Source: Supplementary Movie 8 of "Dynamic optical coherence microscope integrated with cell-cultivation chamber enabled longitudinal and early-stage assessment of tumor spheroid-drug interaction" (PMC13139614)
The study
The authors combine a label-free 1310 nm DOCT microscope with a small cultivation chamber (37 °C, 5% CO2) and follow human breast cancer (MCF-7) spheroids treated with doxorubicin, tamoxifen or paclitaxel at 0.1, 1 or 10 µM, alongside untreated controls.

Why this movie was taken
It is one of the tamoxifen series and shows one spheroid given 10 µM tamoxifen (TAM) on day 5 of culture, in a flat-bottom well. Both panels are cut-away 3D renderings of the same spheroid. Left, LIV: size of the OCT signal fluctuations over about 6.5 s. Right, OCDS: how fast the signal decorrelates. Both report intracellular motion; green is high, red is low. The static well-plate bottom in contact with the spheroid gives low LIV. The spheroid was shifted to the image center by software. One volume every 4 h, 0 to 100 h on the printed clock; 0 h is 2 h after drug addition. Scanned field 1 × 1 mm; no scale bar.

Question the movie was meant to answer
Do the spheroid's size, shape and LIV and OCDS patterns change during treatment at this dose, and if so when and where?

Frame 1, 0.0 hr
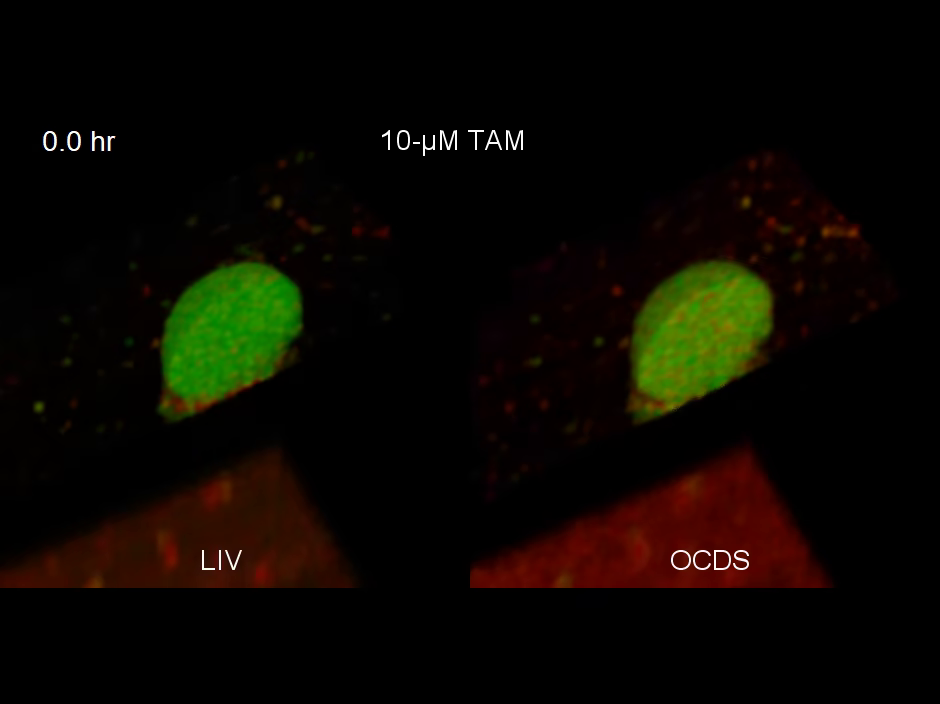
The system is a ball of MCF-7 cells, an estrogen-receptor-positive breast cancer line, held together by cadherin junctions and matrix. Living cells constantly shuttle vesicles and mitochondria and remodel their cytoskeleton at the cost of ATP, so loss of LIV or OCDS signal would suggest cells slowing or dying. Oxygen, nutrients and drug enter from the surface, and in large spheroids the core often becomes starved and necrotic.

Tamoxifen, partly through active metabolites, competes with estrogen at its receptor and mainly arrests cells in G1. At 10 µM, other work also reports receptor-independent toxicity, including membrane and mitochondrial damage, so both slowed growth and killing are possible here.

Two hours into exposure, the spheroid is compact, smooth and dome-shaped, and its cells still look active throughout. LIV is high almost uniformly across the cut face, with no low-motion core, which argues against established central necrosis. OCDS is also fairly high but more mottled, probably because cells or subcellular regions move at different speeds. Low values collect along the base and its lower corners, where the static plate contributes, so they need not mean dying cells. With no pre-drug volume, this is an early-exposure reference rather than a true baseline.

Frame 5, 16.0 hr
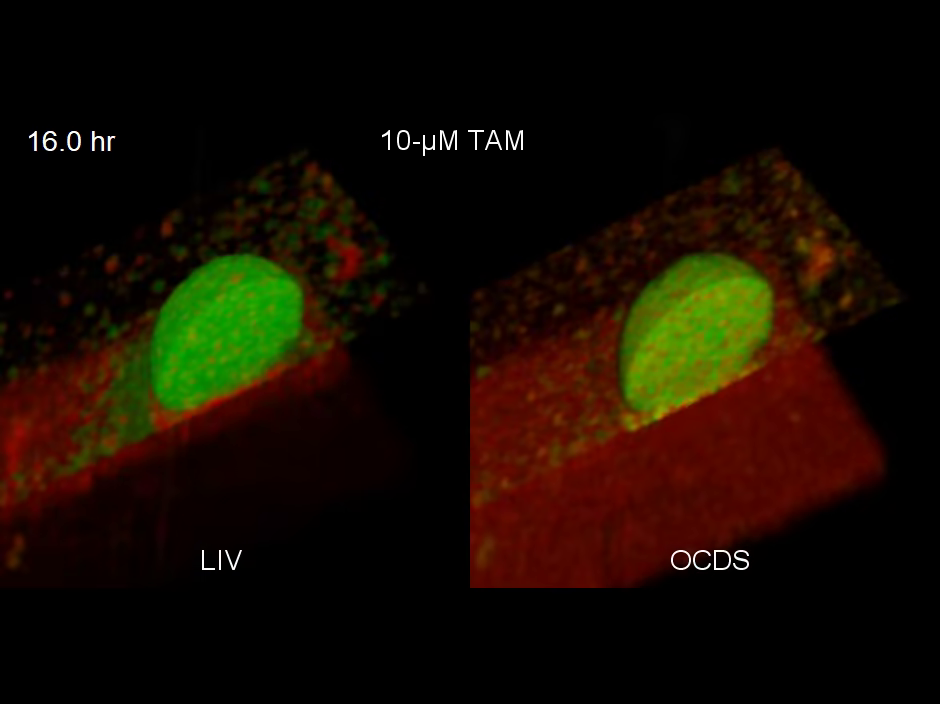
The spheroid is growing while its cells keep moving their contents vigorously about 18 h into exposure, so 10 µM tamoxifen has so far neither stopped enlargement nor silenced the cells. Between 0 and 16 h it becomes about 15% wider and 13% taller, rising from volume to volume. Growth in both directions argues against simple settling, which would flatten it. Division is the likely cause, because cells already past the estrogen-dependent G1 checkpoint can finish their cycle, although swelling could add to it.

LIV stays high across the cut face. OCDS dips slightly at 4 h, with more low specks, and largely recovers by 16 h without forming a slow core or rim, so any early slowing was brief or was variation between volumes. The low signal that appears around and beneath the spheroid comes from the plate and its changing position in the rendering, not from dying tissue.

The outer surface stays smooth, with no sign of cells shedding. Early growth arrest could still be starting, since G1-arrested cells go on making ATP and transporting organelles, but these signals cannot show what fraction has stopped cycling.

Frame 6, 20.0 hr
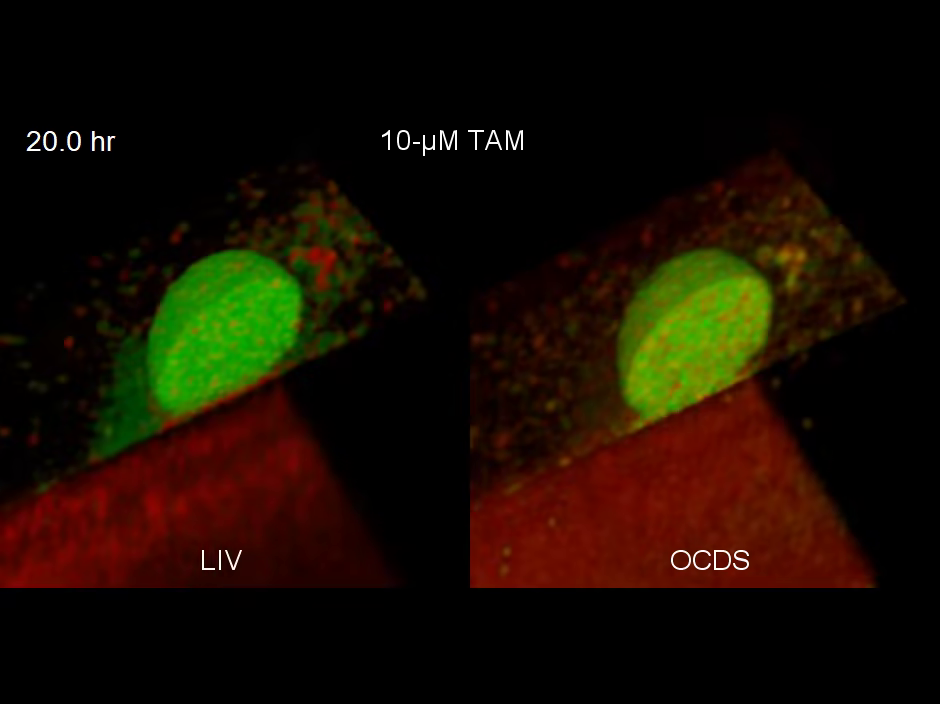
The spheroid's cells remain broadly active about 22 h into exposure, so the drug has still not shut down motion on a large scale. LIV stays high from rim to centre. The cut face carries somewhat more small low-LIV specks than 4 h earlier, and OCDS is slightly more mottled. The specks are scattered, not gathered into a core or outer shell, so a few cells or subcellular regions may be slowing, but the change is small enough to be ordinary variation between volumes. If it is an early drug effect, mitochondrial stress that limits ATP for transport is one possible cause.

The spheroid keeps its size, compact dome and smooth edge, so cell-cell adhesion appears intact. Its stable size over 4 h says little about G1 arrest, because MCF-7 cells take about a day or more to divide. The smooth, dim high-LIV patch beside its base is probably signal trailing below the spheroid, not cells migrating out.

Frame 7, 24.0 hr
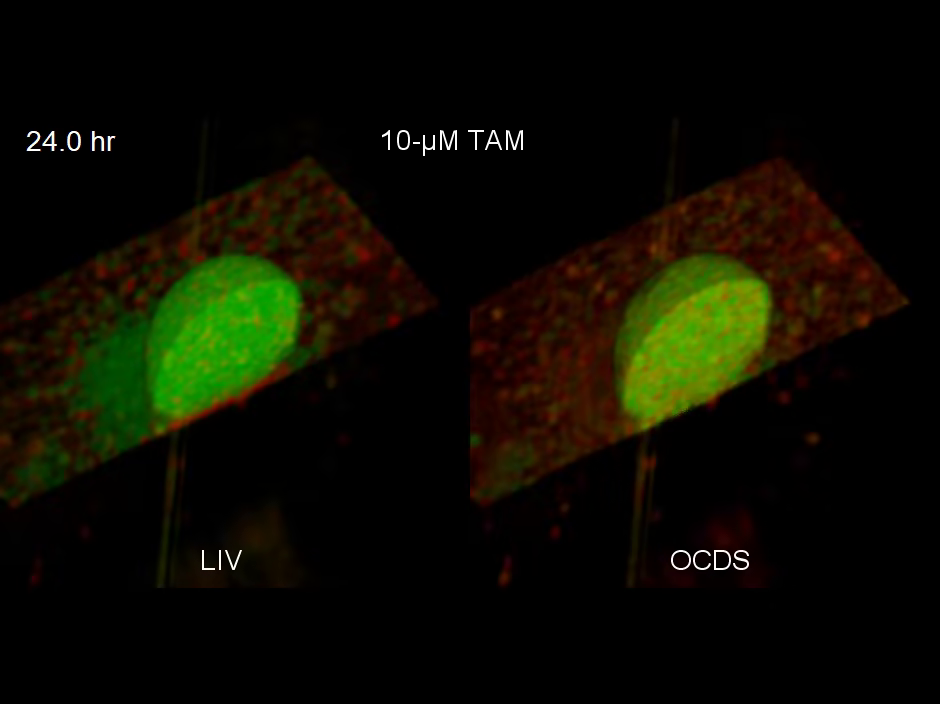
The spheroid's cells show no clear new response about 26 h into exposure: they still move their contents vigorously from rim to centre. LIV stays high across the cut face, and its scattered specks have neither spread nor gathered into a slow core or outer shell. OCDS keeps the same fine mottling. The slight speckling at 20 h therefore now looks more like ordinary variation than the start of a progressive mitochondrial failure, although scattered stress in a few cells cannot be excluded.

The spheroid also keeps its size, smooth edge and compact dome, with no visible shedding, so its cells probably still adhere firmly. G1 arrest could already be under way, since arrested cells remain metabolically active, but these signals cannot show it. The large change beneath the spheroid is in the plate signal and its rendering, and the low-LIV strip along the base is likewise best explained by plate contact, not dying cells.

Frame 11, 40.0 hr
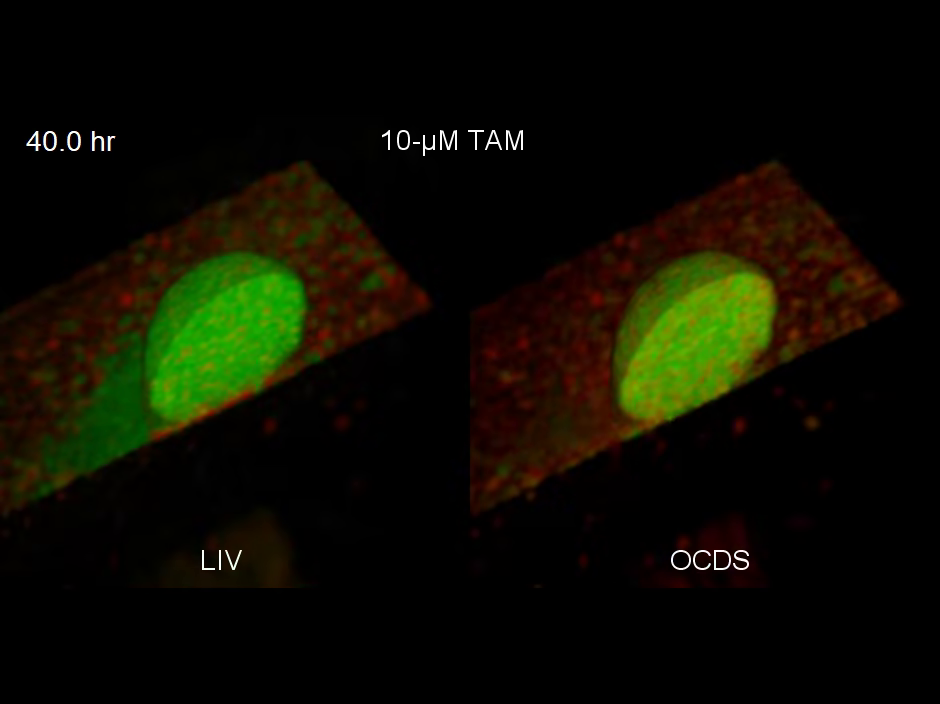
The cells in the middle of the spheroid begin to give faster signal decorrelation about 30 to 42 h into exposure, the opposite of what a starving or poisoned core would be expected to do. From 28 h OCDS rises in the centre of the cut face and by 40 h clearly exceeds the rim, which changes little. Low-OCDS specks shrink from about 5% of the face at 24 h to under 2%. LIV stays high from rim to centre, so the size of the motion has not risen with its speed. Faster transport or a change in which organelles move could do this, but OCDS cannot tell them apart.

The spheroid also enlarges slightly, by about 5% in width and 4% in height since 24 h. Most of that gain appears by 32 h and then persists. Some cells may still be dividing, and swelling could contribute. The untreated spheroid in this series gained a similar fraction up to this time, so no growth slowing specific to the drug is evident yet.

The edge stays smooth with no visible shedding, suggesting that cell-cell adhesion holds. The low LIV along the base still fits plate contact.

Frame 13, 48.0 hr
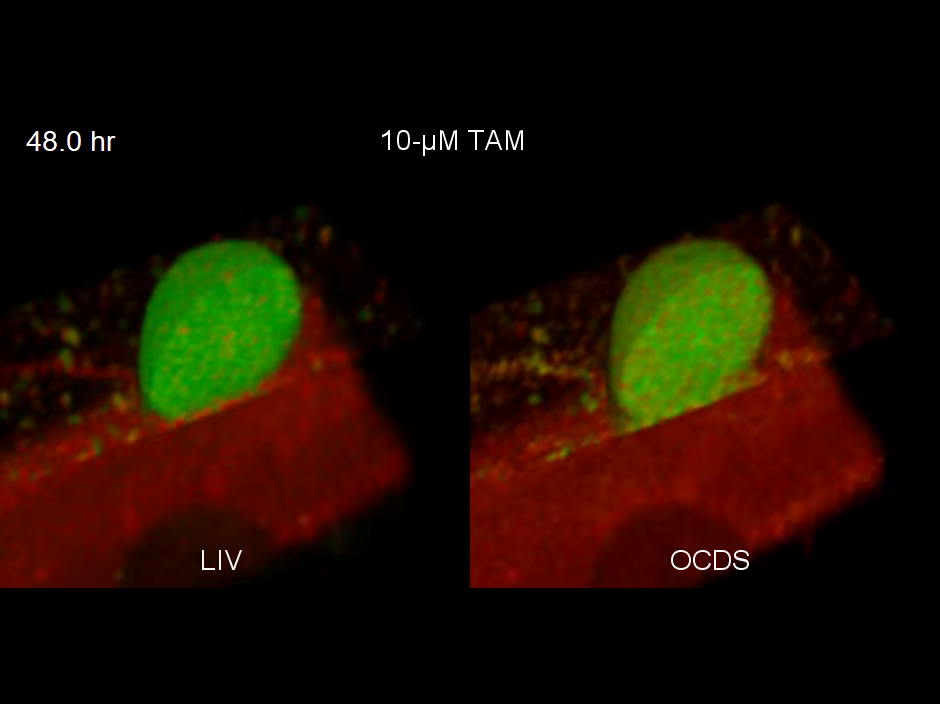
The spheroid's cells are still broadly active about 50 h into exposure, around two days after the drug was added, and the fast centre persists. LIV remains high from rim to centre, with no slow core or shell. OCDS keeps its mottling, but its average is no lower than at 40 h and the middle still decorrelates faster than the rim, so there is no sign of cells slowing. A lasting centre-to-rim difference over several volumes is unlikely to be chance variation, and may mean that interior cells have changed how their contents move.

The spheroid keeps its smooth dome and looks about 5% taller at the same width, and a thin, low-to-intermediate skirt now extends along its base. Cells spreading on the plate or loose material collecting there could produce the skirt. However, the plate's rendered position and angle change from 44 h onward, so a different cut through the base may explain both the height and the skirt. The broad low-signal sheet beneath is plate signal, not dead tissue. Neither growth nor G1 arrest can be inferred from this interval.

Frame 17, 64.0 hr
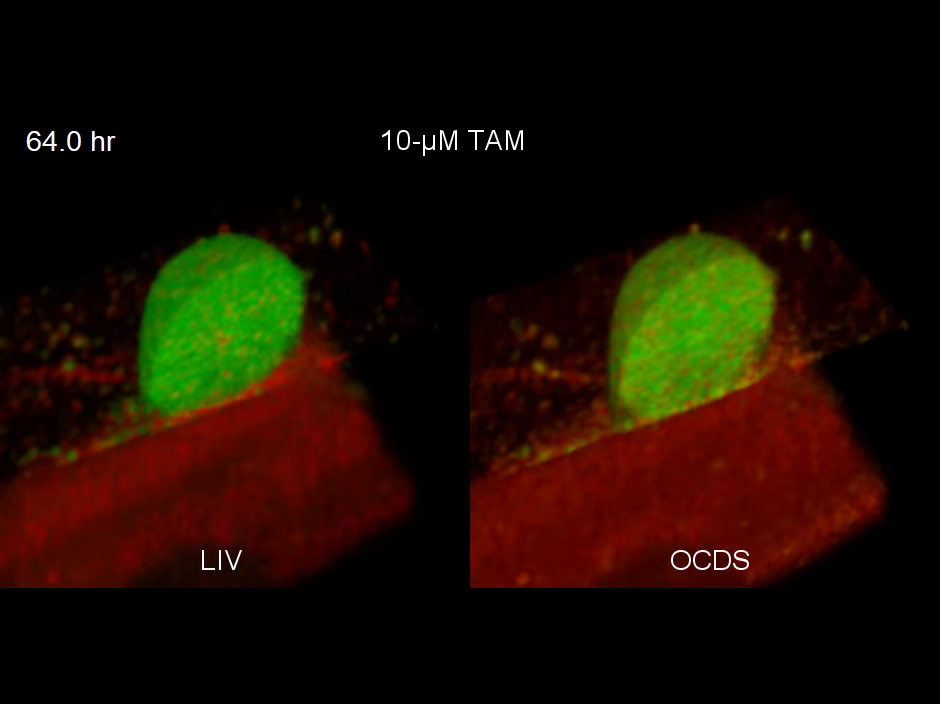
The spheroid's cells keep moving their contents vigorously about 66 h into exposure, and their signal decorrelates faster rather than slower, so 10 µM tamoxifen has still not caused widespread killing here. OCDS climbs further between 48 and 64 h despite swings between volumes, stays highest in the middle, and low-OCDS specks nearly disappear. LIV stays high overall, but at 64 h low-LIV specks gather near the middle of the cut face. Smaller fluctuations where decorrelation is fastest would suggest a changed kind of motion rather than a stalled core, though one volume cannot establish it. Continued activity remains compatible with G1 arrest.

The spheroid is only about 2% larger in each direction, too little to separate slow growth from swelling or a shifted cut. Its upper flank looks slightly angular at 60 and 64 h, which local cell rearrangement could produce. A small low-LIV speck stands clear of the apex at 52 h and meets the outline by 64 h, which fits debris behind the spheroid better than a cell leaving it. The basal skirt is still present at 64 h, and its OCDS shifts along with the plate signal, so cell spreading remains unproven.

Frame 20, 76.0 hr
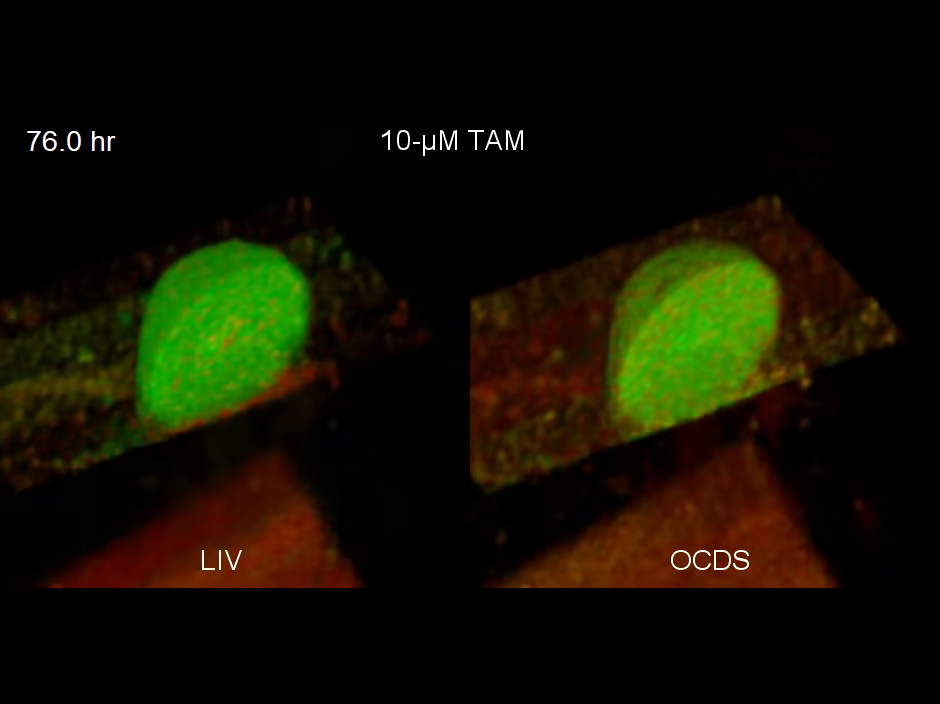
The middle of the spheroid now shows two opposite changes about 78 h into exposure: its LIV is slightly lower while its OCDS is the highest on the cut face. Low-LIV specks make up about 10% of the central area and only 1% further out. Early central stress would be expected to slow OCDS as well, so the cells there may instead be making smaller but faster movements, for example after a change in organelle number, size or traffic. Most cells elsewhere keep high LIV and probably still make enough ATP for transport.

The spheroid has also grown about 5% wider and 4% taller since 64 h while keeping a mostly smooth outline. Some division therefore probably continues, at least balancing any cell loss, although swelling could add to the size. In an earlier study, 10 µM tamoxifen broke up MCF-7 spheroids and lowered LIV and OCDS within three days (PMC10858208); nothing like that is seen in this spheroid.

The apex speck fades and is mostly overtaken by the enlarging outline by 76 h, which favours debris behind the spheroid. The dark gap beneath the base reflects a shift in the plate signal, not detachment.

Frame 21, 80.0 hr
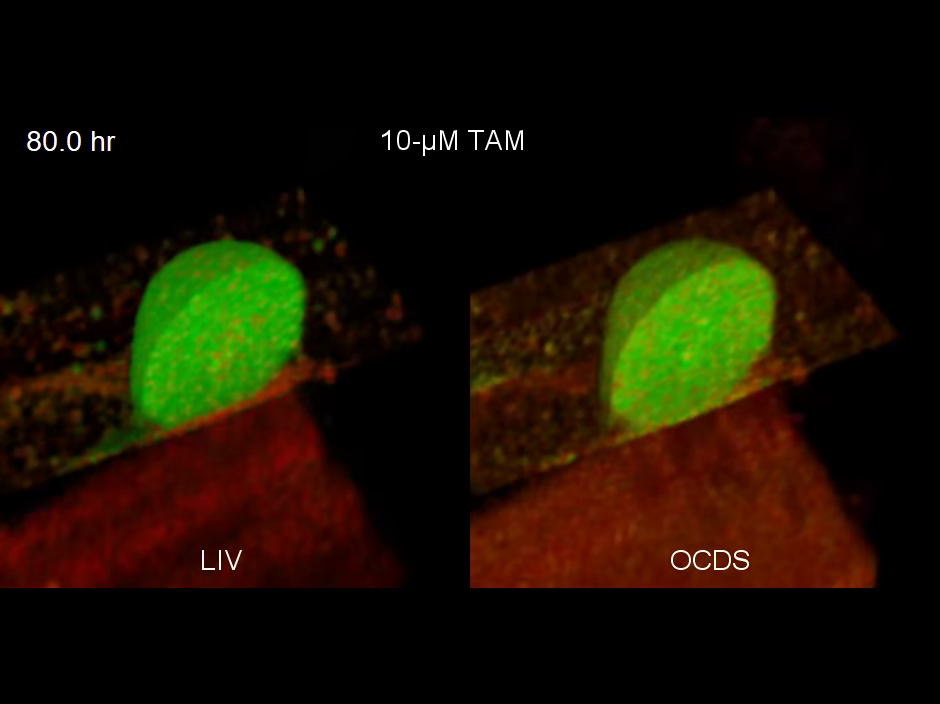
The spheroid's cells are still broadly active about 82 h into exposure, and the contrast between its middle and its outer part persists. Low-LIV specks are a little more common over the whole cut face, but remain densest in the middle, at about 9% of that area against 2% further out. OCDS is again highest in the middle and almost no low-OCDS specks remain, so the cells there are not decorrelating more slowly. A starving core would be expected to lose both signals, so the pattern still fits smaller, faster movements in the interior better than failing energy supply. A direct drug effect on organelles is possible, as is a response to crowding or low oxygen at the centre, and the movie cannot choose between them.

The spheroid keeps its smooth dome and is at most about 2% larger, with no visible shedding, so cell-cell adhesion probably still holds and growth over these 4 h is close to the limit of detection. The plate signal has moved back up against the base, supporting the view that the gap at 76 h was not detachment. The faint fringe beside the base came with that shift, so it is weak evidence for cells spreading.

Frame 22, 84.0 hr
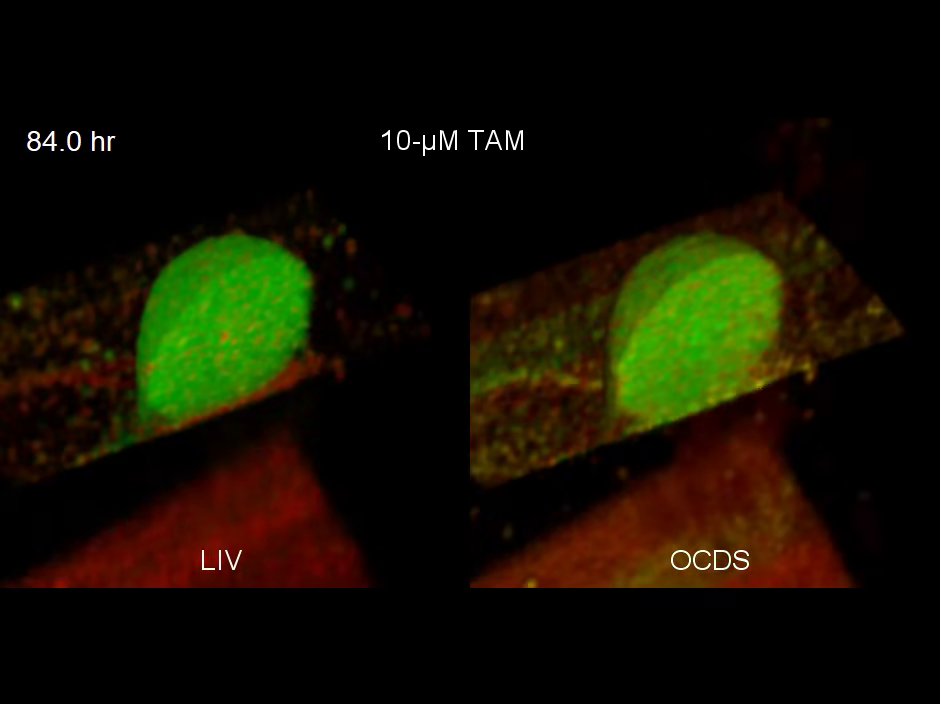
The spheroid's cells show no slowdown about 86 h into exposure, and its interior still decorrelates faster than its rim. Low-LIV specks are sparser than at 80 h but remain concentrated near the middle. OCDS stays high there, its mottling is slightly finer, and low-OCDS specks are absent from the cut face. The outer part is lower by comparison, but it has not slowed since 80 h, so this is a fast centre rather than a failing outer shell. The outer cells, which meet the drug first, therefore give no sign of being hit hardest. Why the centre should be faster is unknown; altered organelle traffic under the drug is one guess.

The spheroid keeps its size and smooth dome, so it shows neither measurable growth nor disintegration over these 4 h. Viable cells held in G1 would fit, as would slow division or division balanced by loss. The gap beneath the base has reopened as the plate signal shifted, much as at 76 h, so it is again not evidence of detachment.

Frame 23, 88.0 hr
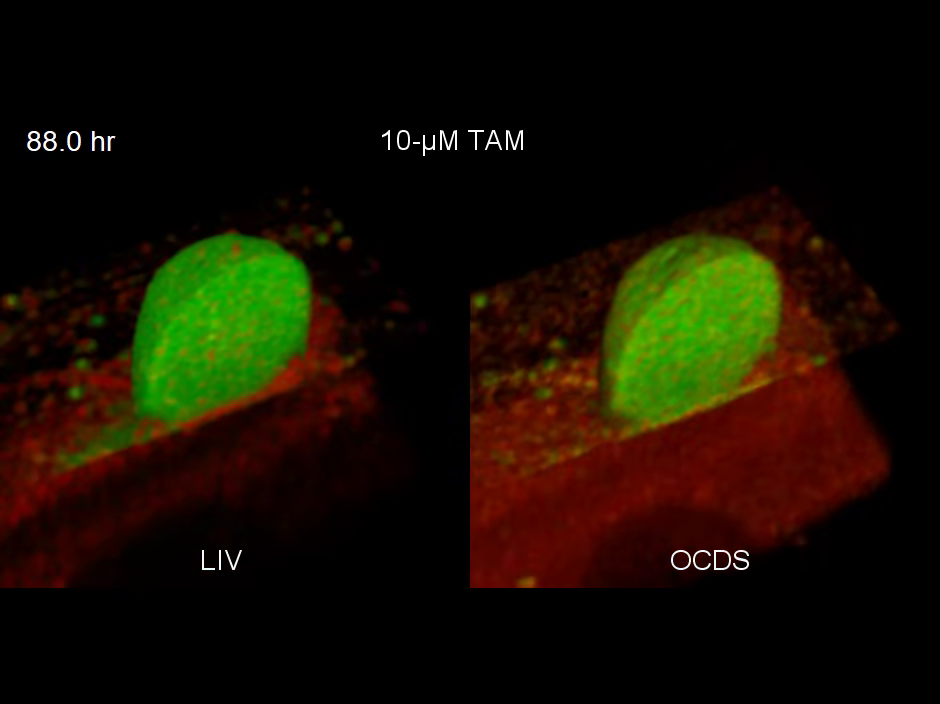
The spheroid's cells remain active about 90 h into exposure, with no sustained slowdown. LIV is still high overall. Its low specks are about as common as at 84 h, slightly less concentrated in the middle, with a few near the apex of the uncut surface. OCDS is essentially unchanged on the cut face and stays somewhat higher in the middle than at the rim, with almost no low specks, so neither core nor shell is slowing.

The uncut outer surface looks more uneven in the OCDS rendering, but mainly because parts of it are dimmer, and brightness in such renderings follows the backscattered signal rather than its speed (PMC10858208). Local roughness of the outer cells or surface shading could cause it; it is not evidence that the drug has slowed them.

The spheroid keeps its dome and is at most about 2% larger, which fits slow growth, G1 arrest or division balanced by loss. A fringe with intermediate to high LIV reappears beside the base as the plate signal returns there. OCDS shows no equally fast fringe, so trailing or plate-related signal is likelier than active cells spreading outward.

